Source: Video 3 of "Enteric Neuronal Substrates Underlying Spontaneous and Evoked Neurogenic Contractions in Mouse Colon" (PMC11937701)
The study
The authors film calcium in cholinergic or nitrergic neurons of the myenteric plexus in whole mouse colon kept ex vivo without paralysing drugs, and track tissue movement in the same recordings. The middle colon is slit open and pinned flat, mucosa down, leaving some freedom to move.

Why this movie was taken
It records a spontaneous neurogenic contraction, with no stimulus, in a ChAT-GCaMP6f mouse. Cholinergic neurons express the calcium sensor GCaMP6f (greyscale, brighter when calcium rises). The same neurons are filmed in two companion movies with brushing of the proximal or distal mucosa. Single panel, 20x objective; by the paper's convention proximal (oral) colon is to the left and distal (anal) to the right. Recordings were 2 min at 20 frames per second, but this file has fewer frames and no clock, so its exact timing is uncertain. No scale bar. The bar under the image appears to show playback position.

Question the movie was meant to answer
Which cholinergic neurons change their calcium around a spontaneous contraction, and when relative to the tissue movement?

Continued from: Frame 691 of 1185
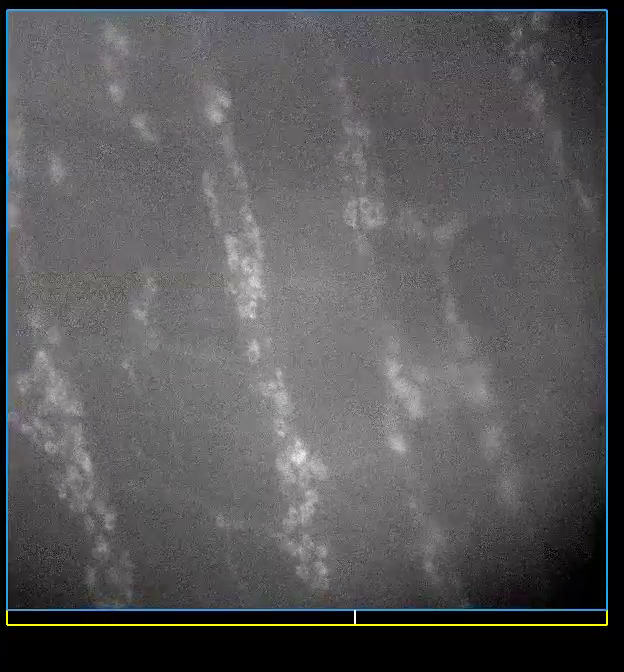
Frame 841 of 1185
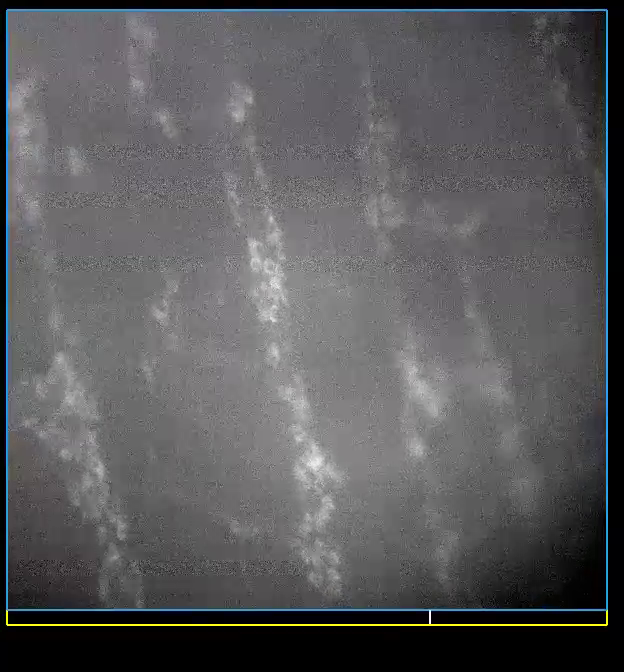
The circular muscle is nearing its relaxed length, while the cholinergic circuit stays quiet. Central-strand cells spread only about 2 percent farther apart and those in the next anal strand by about 1 to 2 percent, against 6 to 10 percent in the last interval, so the release is tapering and tilt could account for part of it. The whole sheet drifts slowly anally, upper cells somewhat farther than lower ones, with spacing between strands almost unchanged. This looks like slow settling or weak outside pull rather than local longitudinal shortening.

The rocking along the circular axis continues through the drift, with four peaks at the same spacing of about 43 frames. Its steady period while the neurons are quiet favours a muscle pacemaker over bursts of cholinergic drive.

I see no convincing recruitment of cholinergic somata. Rings in the mid-central ganglion become crisper together, while the pair in the next anal strand blurs and fades, as shifting focus would produce. The bright lower neighbour of that pair persists, so its earlier fade was probably not a lasting fall in calcium. The brightest soma in the lower central ganglion also persists, further favouring high resting signal or tonic firing over stretch-driven activity.

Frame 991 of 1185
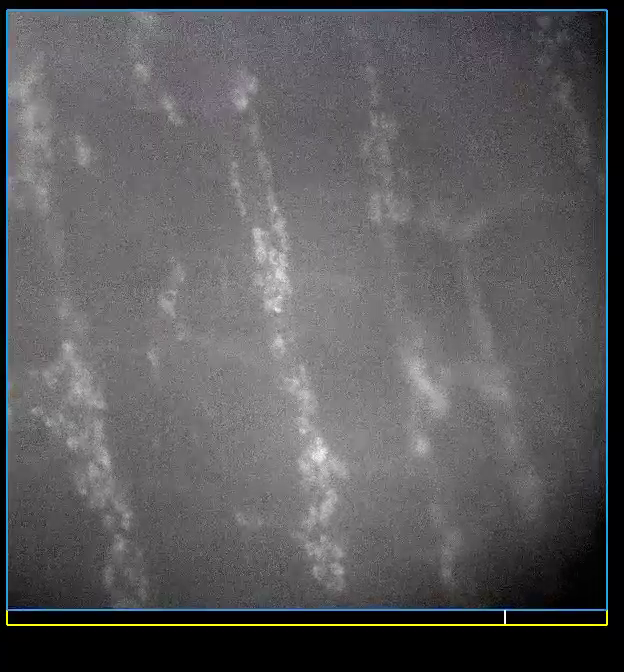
The preparation is now settling into quiet between contractions, with the circular muscle close to its relaxed length. Cells along the central strand end only about 1 percent farther apart, within reach of tilt, so the relaxation that tapered in the last note has probably almost ended. The ganglia keep rocking together along the circular axis, about every 41 frames, with a small net drift. Spacing along the strands wavers by only 2 to 4 percent during these cycles, so each could be a weak local phasic contraction or a pull from muscle outside the field. The steady rhythm, close to that of the muscle's pacemaker cells, makes a myogenic source likelier than passive recoil.

These movements bring no convincing cholinergic recruitment. Rings in the mid-central and upper central ganglia and the isolated oral soma sharpen, so focus can explain their contrast. The brightest lower central soma stays lit through each cycle, so its signal is still best read as steady, from high baseline or tonic firing, and not tied to movement.

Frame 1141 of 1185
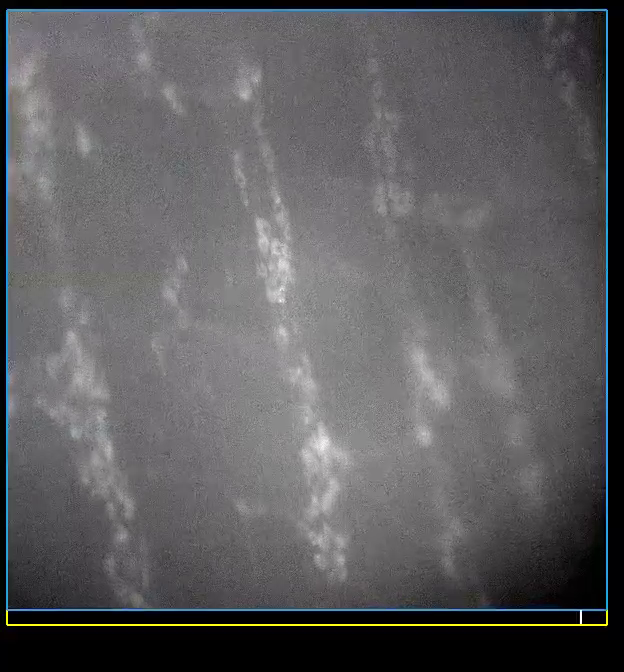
One cholinergic neuron fires briefly while the rest of the circuit stays quiet and the muscle is relaxed. A soma low in the central strand, a modest ring for most of the interval, brightens by about half near frame 1115, peaks near 1121 and is back to its ring within about 20 frames, some two seconds if the file spans two minutes. Adjacent rings stay level, so focus cannot explain it. It is the same soma, by its place in the ganglion, that was already bright before the contraction. No contraction follows within the interval, so activity in this cell alone is evidently not enough to start one.

The ganglia keep rocking along the circular axis about every 42 frames with a small net drift. Spacing along and between strands wavers by 2 to 3 percent in each cycle but ends essentially unchanged, so the taper seen in earlier notes has reached a plateau. These movements are probably low-amplitude myogenic contractions, known in mouse colon to occur without neural drive, here or just outside the field.

Ring-like cells in the upper part of the next anal strand resolve better while the oral ganglia soften, as refocusing would produce. The brightest lower central soma, a different cell, stays lit through each reversal and does not track movement. Unlike the earlier shortening, these small movements occur without widespread cholinergic recruitment.

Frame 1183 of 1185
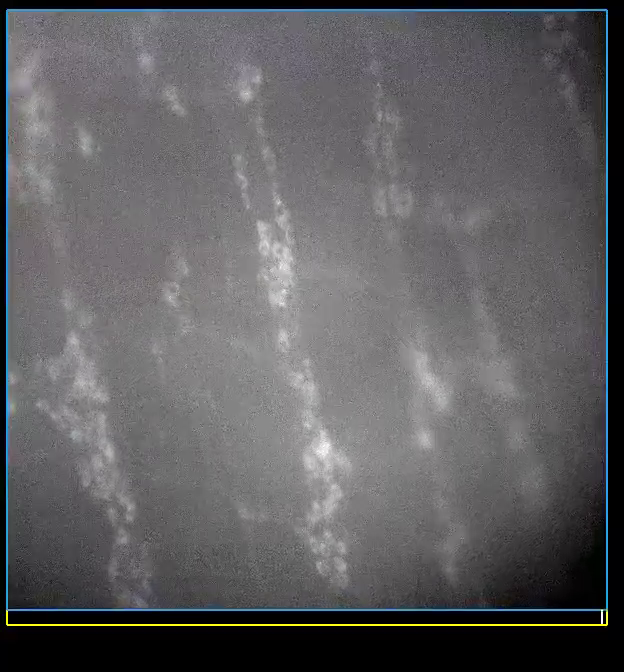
The preparation ends the recording in the same quiet state, with no new contraction and no convincing cholinergic recruitment. The ganglia complete about one more rocking cycle along the circular axis. Lower central cells finish about 1 to 2 percent farther from upper ones, no more than the spacing wavers within a cycle, and strand spacing holds. The brightest lower central soma stays lit throughout, which again fits a high baseline or tonic firing, while small contrast changes in the oral and mid-central ganglia look like refocusing.

This quiet end supports linking the earlier activity to the contraction. A few scattered somata brightened before the tissue moved, more did so before sustained circular shortening, recruitment became widespread as that shortening resumed, and many cells dimmed before clear relaxation. That order suits a cholinergic contribution to excitation, but one event, unidentified neuron classes and movement-related focus changes leave open which cells drove muscle and which responded to it.

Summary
Myenteric cholinergic neurons can excite gut muscle directly or relay signals; GCaMP6f reports their calcium, not their class. Times assume this file spans two minutes, about 10 frames per second. A few scattered somata brightened while the tissue was still (frames 27–53, 3–5 s). The sheet was then pulled orally and the strands drew up to a quarter closer along the gut, probably by longitudinal shortening (55–131, 6–13 s). Sustained circular shortening began near frame 137 (14 s) as the sheet slid anally and most of those gaps reopened. As it slowed, more cells joined (205–217, about 21–22 s); recruitment spread across most strands as shortening resumed (217–250, 22–25 s). By frame 345 (35 s), the central strand was about a quarter shorter than at frame 1, although tilt may contribute. Cells had begun dimming one by one, and most of the rest fell together near frames 340–365 (34–37 s). Relaxation was clear between 409 and 541 (41–55 s), then tapered, while the sheet rocked about 14 times a minute. By frame 1183 the central strand was within about 2 percent of its starting length, and the next anal strand about 8 percent short.

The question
The movie answers partly. A scattered subset of cholinergic neurons across several strands raised calcium, leaving dim neighbours. Before any movement, a mid-central anal-edge soma pulsed (peak frame 45) and one in the most anal strand brightened; a soma low in the central strand was bright from frame 1. During the oral pull the anal-edge soma rose again and held until about frame 300, and a pair and an elongated soma on the oral side of the central strand followed (105–121), still before sustained circular shortening. Another mid-central soma was active only around its onset (121–165). Most joined later, as shortening resumed (205–259). Many dimmed before clear relaxation (268–367). Unknown cell classes, shifting focus, movement from outside the field and a single event leave cause and response unresolved.

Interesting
First, active periods differed: the mid-central anal-edge soma fell to half its rise near frame 301, a lower oral soma near 315 and its elongated neighbour near 347, close to when several others fell. Cells may differ in input, excitability or calcium clearance. I am fairly confident of this. Motion-corrected imaging with a calcium-insensitive reference label, then staining for class markers, would test it.

Second, the oral pull preceded circular shortening. The same pull occurs in the companion movie with proximal brushing, but with distal brushing the field first moves anally and its strands do not draw together. The pull may therefore show contraction approaching from the oral side. Confidence is moderate; wider tracking, with and without tetrodotoxin to block nerve firing, would help.

Third, the late rocking had a steady period of about 43 frames, near the 15 per minute of pacemaker interstitial cells in mouse proximal colon (PMC7806270), and went on without widespread cholinergic activity. During it the soma low in the central strand that was bright at the start flashed alone near frame 1121 and no contraction followed before the file ended. A myogenic rhythm is likely; it should persist in tetrodotoxin, while such flashes should stop.

